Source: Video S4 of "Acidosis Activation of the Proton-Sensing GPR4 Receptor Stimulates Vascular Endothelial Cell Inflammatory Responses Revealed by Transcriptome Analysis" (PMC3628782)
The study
The authors treat primary human umbilical vein endothelial cells (HUVEC), carrying an empty vector or overexpressing human GPR4, with media of different pH, and examine gene expression and binding of U937 monocytic cells.

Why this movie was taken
It is one of six clips (vector or GPR4 cells; pH 8.4, 7.4 or 6.4) from a parallel-plate flow chamber assay. By caption and file order, this one is HUVEC/GPR4 treated with pH 8.4, the alkaline control; no label in the frames confirms it. A HUVEC monolayer was kept in pH 8.4 medium for 5 h, washed, then U937 cells (1 million per ml) were flowed over it for 5 min during filming, at a wall shear stress of 0.5 dyne/cm2. Single panel, transmitted-light appearance, no fluorescent marker shown; the orange tint is not described as a marker. The companion Video S1 is described as a 15-second clip; timing here is not stated. No clock or scale bar.

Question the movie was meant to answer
How do U937 cells behave under flow over GPR4-overexpressing HUVEC treated with pH 8.4, and do any interact with the monolayer?

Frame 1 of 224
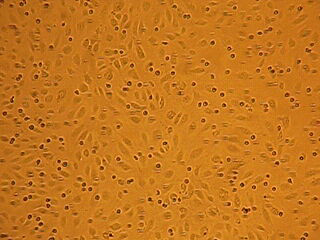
The endothelium here is a HUVEC monolayer carrying extra GPR4, and monocyte-like U937 cells are being carried across it. In other work, protons titrate histidines on GPR4's outer face and switch on Gs and cAMP signalling, while inflamed endothelium captures monocytes through E-selectin, which supports tethering and rolling, and through VCAM-1 and ICAM-1, which bind leukocyte integrins and hold cells firmly. At pH 8.4, the condition assigned by caption order, GPR4 should be almost silent, so this movie asks how much U937 binding occurs without acid, when any basal adhesion must come from receptor-independent or residual signalling. The gentle shear of 0.5 dyne/cm2 gives even weak bonds a chance to form.

The HUVEC look spread and well covering, with faint oval to elongated bodies that share no single orientation. Over them lie many compact, round, refractile U937 cells, mostly single, with a few pairs and small clusters. Some are sharp, so they moved little during the exposure and are either attached or slow; others are split into parallel streaks along one axis, as expected of cells carried by the flow. One frame cannot separate firm adhesion from rolling or slow drift near the wall, so persistence in later frames is the test.

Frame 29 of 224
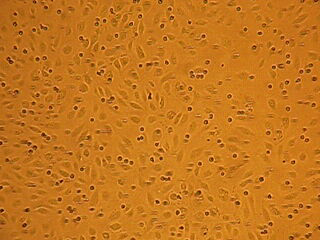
Nearly all the U937 cells are being transported across the endothelium, but at least one round body is already held. The HUVEC bodies keep their places, and so does a dark, bright-haloed body of about U937 size toward the downstream part of the monolayer, while flowing cells pass it. It is slightly flattened, so it is probably a U937 cell that bound before filming, though a dead cell or rounded HUVEC could look similar. The other sharp round cells move downstream, so a sharp outline does not by itself mean attachment. A dark doublet near the upstream edge holds its lane, changes orientation, and covers about two fifths of the field at a fairly steady pace with no visible stop.

Selectin-mediated rolling is typically much slower than free flow and jerky, as bonds form and break, so smooth travel fits cells drifting near the wall, with the doublet probably tumbling in the shear. Streaked cells are probably faster, higher in the flow. One round cell does slow to less than half its pace for about four frames while crossing a HUVEC, then recovers, which could be a weak contact or a bump in the cell surface. So far few effective ligands seem available, as expected if alkaline pH leaves GPR4 quiet.

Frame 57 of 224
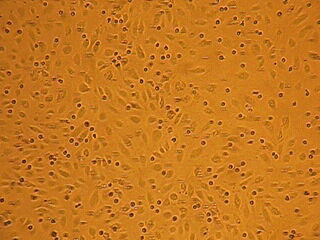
The U937 cells are still passing over the endothelium, with no new firm capture. The tumbling doublet keeps its lane, flips orientation again, and crosses nearly half the field at an almost even pace to the downstream edge. A second doublet that entered later, in another lane, also advances steadily but about a quarter slower. The single dark body held since the start stays put while cells stream past it, so the endothelium, or whatever holds that body, resists this shear.

The unequal but steady speeds probably reflect height above the endothelium, since flow is slower nearer the wall. Height does not explain everything: late in this stretch one round cell drops to under half its pace for about four frames beside a group of HUVEC, then speeds up again. A short-lived bond could do this, though the raised edge of a HUVEC deflecting the cell could too.

One small pale refractile body also stays put among the HUVEC, but unlike the held body it does not look like a dark, round U937 cell. The HUVEC themselves do not visibly change. This continues to suggest few effective ligands, but motion alone cannot show how active GPR4 is.

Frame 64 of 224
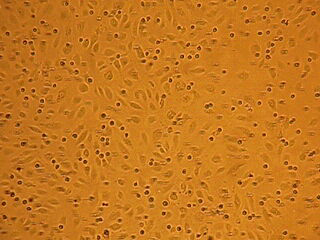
Most U937 cells travel as independent particles sliding past one another, but one now nearly stops on the endothelium and is released. Close to the downstream edge of view, a round cell that had advanced steadily slows from more than half a diameter per frame to almost nothing, creeps for about four frames, then moves on. Near the side of the field a second cell drops to about half pace over a crowded patch of HUVEC before recovering. Such braking and release is what short-lived tethers produce, and probably marks bonds too few to hold the cell; contact with raised HUVEC is the alternative.

Elsewhere one cell closes on a neighbour just ahead, overlaps it in the image, and emerges slightly downstream, having moved about one and a half times as far. Neither stops, and they do not stay joined. Shear probably explains this, with faster cells riding higher above the endothelium. A dark doublet turns through several orientations at a nearly constant rate, as expected of a free aggregate rotated by the velocity gradient rather than one pinned to the surface.

The held body, the pale refractile body and the HUVEC remain in place. The alkaline-treated monolayer is weakly adhesive rather than inert, though selectin and integrin-ligand levels are not visible here.

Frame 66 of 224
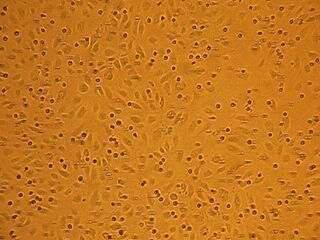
The U937 cells continue to travel past one another, and a close encounter between two of them leaves no lasting bond. A pair that almost overlapped at the start is several cell diameters apart two frames later, because the leading member moved about twice as far. A tight group farther upstream is also reshuffled: faster cells pull ahead of or catch up with slower ones, and none of its members stops. Clumps like these are therefore often chance alignments of cells in different flow layers, not firmly joined aggregates.

A row of three elsewhere keeps nearly the same spacing as it advances, probably because its members ride at similar heights, although weak cell-to-cell contact could do the same.

The HUVEC and the one held body keep their places while even the slower U937 cells I can follow move at steady steps. Capture is therefore rare rather than absent, and two frame steps are too few to exclude very brief tethers.

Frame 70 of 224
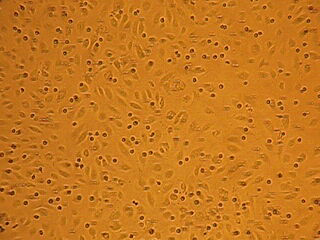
The endothelium now brakes one U937 cell while its neighbours flow on. The rear member of the row of three takes steadily shorter steps, from about one cell diameter to a small fraction of one, and the two cells ahead pull away at unchanged pace. All three had ridden together, so a difference in flow height is an unlikely explanation; the rear cell has probably met an adhesive spot, or a surface irregularity, on the monolayer.

Other cells still slide past in what look like stacked flow layers. One overtakes a slower neighbour after closing a gap of more than two diameters, moving nearly twice as far each frame. A smaller, blurred cell catches both from behind, covering over three times the slower cell's distance. Its blur fits a position higher in the flow.

Several of the slowest freely moving cells share nearly the same pace, about one diameter per frame, which probably marks drift close to the wall. If this clip also lasts about 15 s, that is very roughly 200 µm/s, close to unbound near-wall drift at this shear and much faster than typical rolling. Against that common pace, the rear cell's loss of speed stands out. The HUVEC themselves do not visibly change.

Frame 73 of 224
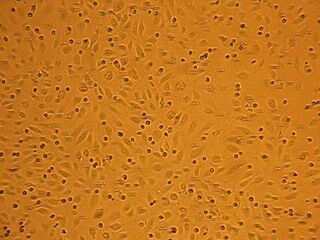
One U937 cell is now held on the alkaline-treated endothelium while the rest drift by. The rear cell of the former row of three stays almost exactly in place through this stretch, its two companions continue downstream, and other cells pass close beside or over it. Holding a cell against the flow needs a force that drift alone does not supply, so a small cluster of bonds is probably carrying the load, although snagging on an uneven HUVEC surface is possible.

Elsewhere, contacts between U937 cells do not appear to last. In a compact triangle of three, the rear cell moves about one and a half times as far as its companions and ends slightly ahead of them, while the other two advance in step, so the triangle is a passing arrangement. A softer-looking cell covers about three and a half times the distance of a slow cell and catches up with it without pausing, as expected if it rides higher in the flow.

Many slower U937 cells cluster near the pace seen earlier, about one cell diameter per frame. They have probably settled close enough to sample the surface, so the rarity of stops suggests few effective ligands, unevenly available. Receptor levels are not visible, and the HUVEC show no change.

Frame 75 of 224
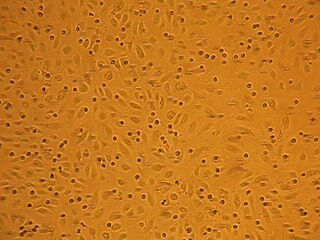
The braked U937 cell is beginning to slip free of the endothelium. After about five frames almost at rest it has edged forward again, still far slower than the cells passing it. A hold this short, followed by creep, fits a few weak bonds that break under load before more can form; release from a surface irregularity would look similar. It has not become firm arrest, which in other systems needs integrins engaging VCAM-1 or ICAM-1.

Around it, transport continues. Two overlapping cells beside two slower ones come apart, the leader covering about twice the distance of its partner in steady steps. Nearby, a tilted doublet closes most of its gap to a slow single cell, again at over twice that cell's pace. Both fit cells in different flow layers, with the image stacking them briefly.

A few U937 cells move at only about three quarters of the common slow pace, in nearly equal steps. They are probably drifting even closer to the HUVEC, where fluid drag near the wall slows them, though fleeting weak contacts could do the same. The HUVEC do not visibly change.

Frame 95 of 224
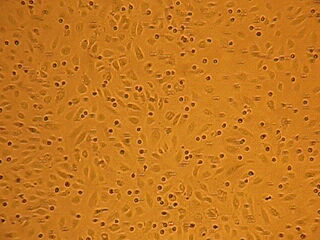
The endothelium slows two more U937 cells during this stretch, holding neither. One reaches an elongated HUVEC at nearly a cell diameter per frame, then crawls across it for about seven frames at less than a quarter of that pace before regaining speed. The other nearly halts for about three frames at the downstream edge of an oval HUVEC, then moves off; a cell following it over the same edge shows no comparable stop. The cell braked earlier has also rejoined the flow. These are probably short tethers at sparse, patchy sites, although HUVEC relief could also impede cells.

Most cells are not affected. One single cell advances by about its own diameter per frame throughout its visible run, and another gains on a slower neighbour at about one and a half times its pace. A dark doublet stays compact while turning and crosses about a third of the field at a nearly even pace, so its members are probably truly joined, either by adhesion between U937 cells or as incompletely separated daughters.

The dark body held since the start is still there. When the whole monolayer shifts slightly near the end of this stretch, it shifts with the HUVEC, so it sits on them rather than in the optics.

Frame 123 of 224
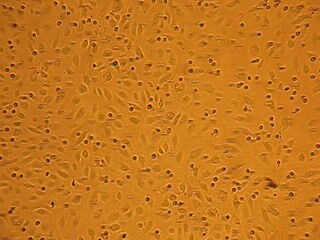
The endothelium catches another U937 cell for a moment and lets it go. The cell reaches the downstream edge of a large granular HUVEC at about one diameter per frame, stays almost fixed there for about six frames, then regains its speed. Other cells pass beside it during the hold, so the flow has not paused; the cell was probably tethered at that edge, or lodged against it.

A large dark body gives the opposite case, transport well above the surface. It enters upstream and crosses most of the field in about nine frames, roughly five times faster than the slow cells. It arrives spread and ragged and becomes more compact, probably tumbling; it may be a clump of dead cells or debris. The slow cells beneath it are not visibly dragged along, which fits a position higher in the flow.

Near the HUVEC, the joined doublet turns while covering nearly equal distances until it leaves. A cell with a small projection also advances steadily, about one diameter per frame, so the projection is probably an attached fragment or bleb rather than a tether under load.

One U937 cell now overlaps the stationary refractile body, apparently arriving at the usual slow pace. Only its next movement can distinguish passing from capture. The HUVEC show no visible response.

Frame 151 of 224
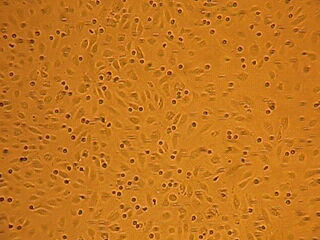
The U937 cells drift over the alkaline-treated endothelium, with no new stop found in this stretch. The cell that overlapped the stationary refractile body moves off it in the next frame and keeps its pace, so that was passage, not capture. Another round cell hesitates for a frame or two near a HUVEC early on and then continues, which is too short to tell a weak bond from surface relief.

Near neighbours keep adjusting their spacing. One pair enters at the upstream edge and crosses about two fifths of the field. Its rear member gains until they almost touch, then gradually drops back, leaving the gap much as it began. Such a near miss probably reflects small changes in height or flow disturbance between the cells; if they touched, no lasting bond formed. A second pair closes to near contact and travels on together, so brief cell-to-cell adhesion remains possible there.

A small doublet crosses about a third of the field in nearly equal steps, slightly slower than the first pair. This pace suits transport very near the HUVEC better than halting selectin rolling. The body held since the start and the HUVEC keep their positions, so the evidence favours few effective adhesion ligands rather than none.

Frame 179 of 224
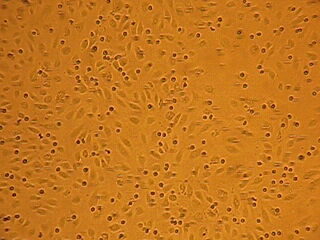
The U937 cells still ride over the alkaline-treated endothelium with no new capture; only the body held since the start stays. The clearest test is an irregular dark body, probably a joined pair or damaged U937 cells, which crosses about a third of the field. Its outline changes from pinched to curved to tilted, as expected of an uneven particle turned by shear, yet its pace stays nearly constant at slightly more than one cell diameter per frame. It passes over or right beside a bright-edged oval HUVEC that stays in place, with no visible slowing there or afterwards. A turning body presents different parts of its surface to the endothelium, so a strongly adhesive patch would probably have made it hesitate.

Two single cells in adjacent lanes also keep going, the rear one gaining until they are almost level, so they are probably at slightly different heights. By contrast, another round cell has just lost most of its speed, at nearly the same place where an earlier cell hesitated, so that spot may be slightly adhesive or raised. Effective ligands still appear scarce, and this clip alone cannot tie the scarcity to quiet GPR4.

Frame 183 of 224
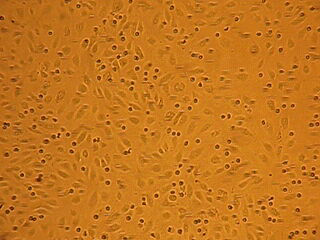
The alkaline-treated endothelium lets U937 cells slide past without new arrest, and the cell that had just lost most of its speed has regained it, so that contact lasted only a few frames. Two other encounters support the layered-flow explanation. An irregular dark body starts behind a round U937 cell, overlaps it and emerges more than two cell diameters ahead, moving about twice as far per frame. Elsewhere, a fast cell catches a slow one at a similar speed ratio; they now overlap, so whether they separate or bind is open. The caught cell keeps moving.

A much smaller dark particle, probably debris or a cell fragment, advances at only about half the usual slow-cell pace. A small body can lie with its centre closer to the HUVEC, where flow is slower, so slow travel need not mean adhesion, although weak contact could contribute.

A pinched doublet turns while taking nearly equal steps of about one cell diameter, and a neighbouring pair keeps its spacing. The HUVEC hold position, and the one body held since the start remains the only lasting attachment I can find.

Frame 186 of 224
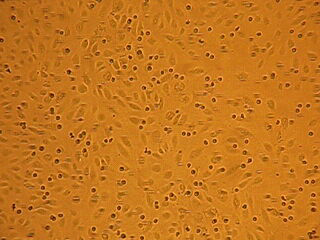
The endothelium makes no new capture here, and apparent clumping resolves into flow at several speeds. A dark overlap upstream separates into two sharp cells, one moving about twice as fast as the other, and two softer ones that seem to move about four and six times as fast as the slowest. Each keeps a steady step, so this was probably a chance alignment of cells at different heights, not an aggregate breaking up.

Nearby, a pinched doublet holds its slow pace, just under one cell diameter per frame, while two single cells coming from behind pass it at two to two and a half times that speed. Neither drags it along nor sticks to it.

One slow U937 cell reaches a bright-edged oval HUVEC without slowing on approach; whether it clears that cell is still open. The small dark particle keeps its half-speed drift, and the HUVEC do not visibly change. With one lasting attachment among so many passing cells, effective ligands still seem scarce.

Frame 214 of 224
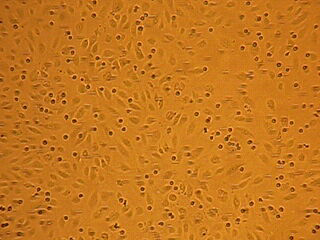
The GPR4 endothelium lets most U937 cells pass but slows one strongly in this stretch. Toward the upstream side, a round cell travelling in a close pair drops from nearly a diameter per frame to a small fraction of that for about five frames, while its companion moves on, then regains speed. Because the pair had shared a pace, a local contact with the monolayer explains this better than flow height; a short tether is likely, surface relief possible. As the stretch ends, another cell has just slowed sharply at the downstream edge of an oval HUVEC, the same edge where a cell paused much earlier, so that site may be adhesive or raised.

The cell I left at the bright-edged oval HUVEC clears it within about three frames without slowing, so that was passage.

Two irregular bodies, probably tumbling pairs or damaged cells, cross a third to two fifths of the field at nearly even pace while changing outline. A slower irregular body is caught by round U937 cells moving up to twice as fast; they briefly form a compact row, and now one cell lies ahead of an overlapping pair.

The held body, the pale refractile body and the HUVEC keep their places. Ligands still seem too sparse for frequent lasting capture.

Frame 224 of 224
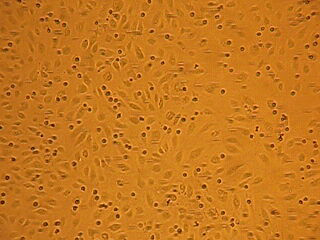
The GPR4 endothelium ends the clip holding two dark round bodies: the one fixed since the start, and a U937 cell that has just arrested. That cell arrives in steady steps of about one diameter, brakes within two frames beside a HUVEC, and then shifts by less than half a diameter through the last nine frames while faster cells stream past. This is the longest new hold in the clip and probably early firm adhesion, as integrins binding VCAM-1 or ICAM-1 would give, but the clip ends before its fate is known.

The cell slowing at the edge of an oval HUVEC creeps there for about seven frames and then lets go, so that hold stayed temporary. Another cell passes right beside the long-held body and loses most of its speed there, perhaps from contact with it or from the disturbed flow around it.

Most cells remain unbound: a side-by-side pair and the cell behind it keep nearly equal steps of about one diameter per frame, and dark irregular bodies overtake a round cell at nearly twice its pace.

The HUVEC stay put. Lasting capture is thus rare, not absent, which fits scarce effective ligands with GPR4 probably quiet. Linking low capture to GPR4 requires the acidic and vector clips, plus measurements of adhesion molecules.

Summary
Endothelium captures passing monocytes only if it displays enough ligands: selectins slow the cells, then VCAM-1 and ICAM-1 hold them through integrins (known from other work). Here U937 cells flow over GPR4-overexpressing HUVEC at pH 8.4 by caption order, where GPR4 should be nearly quiet; in earlier work these three ligands stayed at basal level at this pH (PMC3217975). Most cells drift by at a shared slow pace of about one diameter per frame, tumble as doublets, and overtake one another without lasting bonds, probably because they ride at different heights. One dark round body of U937 size is fixed on the monolayer in every frame. A few cells brake and are released: around frames 58 to 61, 69 to 75, 77 to 84, 104 to 110, 205 to 210 and 213 to 221. One more stops at about frame 215 and is still held at frame 224. A cell overlapping a refractile body in frame 123 simply passed on. The HUVEC keep their arrangement. If this clip also lasts about 15 s, each released hold lasted roughly a quarter to half a second or so.

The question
U937 cells over this monolayer mostly flow without interacting, but not all do: among several hundred followed, about half a dozen nearly stopped and let go, one arrested at the end, and one body was bound throughout. The best evidence is the row of three in frames 66 to 75, whose rear member stalls while its companions flow on, and the stop at frame 215. So interaction is rare and mostly brief, rather than absent. The movie answers the behaviour question well; it does not show which molecules act, and raised HUVEC surfaces could cause some pauses. In the companion clip assigned to GPR4 cells at pH 6.4 (Video S6), about 38 round cells are already held early on and about 66 by the end, against one or two here, in line with acid-dependent capture. These are single fields with different cell densities, so they do not establish GPR4 as the cause.

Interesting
First, the released holds lasted only about four to nine frames. They may be short selectin-type tethers, weak integrin contacts, or cells snagging on HUVEC relief. I favour brief bonds, moderately. High-speed tracking against size- and density-matched inert beads, with selectin- and integrin-blocking antibodies, would separate these.

Second, some sites recur: the downstream edge of one oval HUVEC slowed a cell near frame 79 and another at frames 213 to 221, though other cells passed it freely. It may carry more ligand or simply stand higher. I am unsure which. Staining E-selectin, VCAM-1 and ICAM-1 in the same field, with a height map, would tell.

Third, some doublets stayed joined while tumbling (frames 95 and 183). They may be U937 cells adhering to one another, unfinished divisions or damaged cells. I am fairly sure that some are joined, but unsure why. Calcium chelation, viability dye and a midbody stain would tell.

